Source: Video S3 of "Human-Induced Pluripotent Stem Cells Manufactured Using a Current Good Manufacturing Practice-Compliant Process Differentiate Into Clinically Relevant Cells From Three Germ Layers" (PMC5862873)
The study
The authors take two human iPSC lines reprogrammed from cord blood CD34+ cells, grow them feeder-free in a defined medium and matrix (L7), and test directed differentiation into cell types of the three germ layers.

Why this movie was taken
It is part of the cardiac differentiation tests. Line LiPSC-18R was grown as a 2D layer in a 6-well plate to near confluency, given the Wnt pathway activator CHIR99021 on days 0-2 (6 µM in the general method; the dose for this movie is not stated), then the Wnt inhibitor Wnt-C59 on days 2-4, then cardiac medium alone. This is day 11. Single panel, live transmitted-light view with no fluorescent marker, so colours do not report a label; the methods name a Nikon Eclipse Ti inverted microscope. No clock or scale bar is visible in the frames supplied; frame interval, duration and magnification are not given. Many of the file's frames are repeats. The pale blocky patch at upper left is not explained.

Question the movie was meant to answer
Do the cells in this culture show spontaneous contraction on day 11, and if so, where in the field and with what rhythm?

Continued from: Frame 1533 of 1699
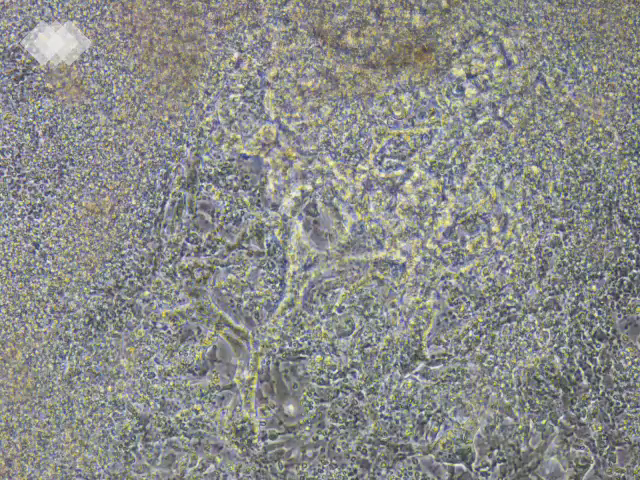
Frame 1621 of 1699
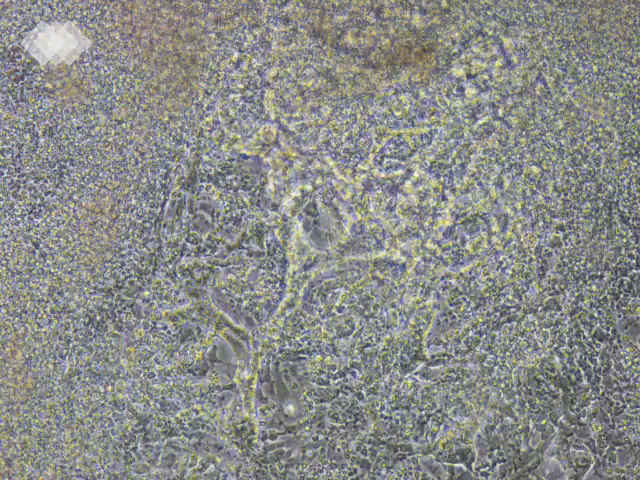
The culture still does not beat again. By the end of this interval about 535 frames have passed since the third onset, longer than both earlier intervals, so the central patch has paused or slowed instead of keeping a steady rhythm. The head of the main cord, the oval thin area's rim, the cross-strand and the forked cord all stay in their resting layout.

The dense layer beyond the cross-strand's outer end and the short outlying cord changes only in a late step. Small dark-centred cells and the grains between them become crisper or are redrawn, with no common direction. A bright round body within this layer, the small ring-like fold beside it and the foot of the outlying cord all stay in place, so a refreshed image explains the change. Pacemaker automaticity in young cardiomyocytes can be unsteady, and non-muscle neighbours can load the focus electrically, but neither cause is visible here. The very slow, uniform shift of the whole field continues, so the recording has not simply frozen.

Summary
This day-11 culture contains working heart muscle. A patch of thick tissue around the oval thin area rests for long periods and contracts three times, starting at about frames 229, 697 and 1087. Each time, the thick head of the main cord and the tissue beyond the oval's far side move toward each other and converge on the oval's upper rim, the oval narrows slightly, and everything then returns to its resting layout. The motion is smaller than one grain of the layer, but the three movement maps are almost identical. A fast rise in the first two beats, a brief hold and a slower return fit sarcomeres engaged by calcium release and relaxed by calcium reuptake, though calcium itself is not imaged.

The forked strands and smooth cells lower down are tugged along the main cord toward the oval. The granular layer beyond the long parallel cells and the flattened cells at the lower edge do not move. Between beats the tissue keeps one layout, held by tension and adhesion. The crisper grains that recur at regular steps, as at 453, 633 and 1533, are image refreshes and not beats.

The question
Yes, this culture contracts spontaneously on day 11, locally and slowly. The site is the central thick tissue on both sides of the oval; clear displacement covers roughly a seventh of the field, including the dragged fork. In the first two beats the rise takes about 12 frames, and in all three most of the return takes about 30-40. The onsets are 468 and 390 frames apart, and after the third no beat follows for the remaining 612 frames, so the rhythm is sparse and irregular. Three beats are too few to define a rate, and seconds cannot be given because the frame interval is unknown. By comparison, the paper's day-14 movie of the same line (Video S4) shows larger beats every 210-216 frames. The comparison holds only if the files play at the same speed, and the cultures may differ in treatment and field as well as age. Day 11 is also later than the first beating at about days 8-9 reported with another two-step Wnt protocol (PMC8987729).

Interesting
First, the beats are uneven and then stop for longer than either earlier interval. A small immature pacemaking focus near threshold, electrically loaded by non-muscle neighbours, could do this. The pause is certain within this recording; its cause is a guess. Longer recording with voltage or calcium imaging, with and without blocking the pacemaker current, would test it.

Second, both flanks of the oval begin to move within the same resolved step, so the patch behaves as one coupled unit, but the start point and conduction direction cannot be read. The convergence point need not be the pacemaker, because a thin, soft oval may simply yield between two shortening regions. Fast calcium imaging, then cardiac troponin T and connexin 43 staining in place, would separate these.

Third, the fork moves with each beat, slightly more than the middle of the main cord that links it to the oval, so it may contain its own muscle and not only be dragged. Confidence is low. Cutting the main cord with a laser would tell: a dragged fork should fall still. The long parallel cells, which never move, may be fibroblast-like cells that limit the spread of force; vimentin staining and traction measurements across that border would test it.

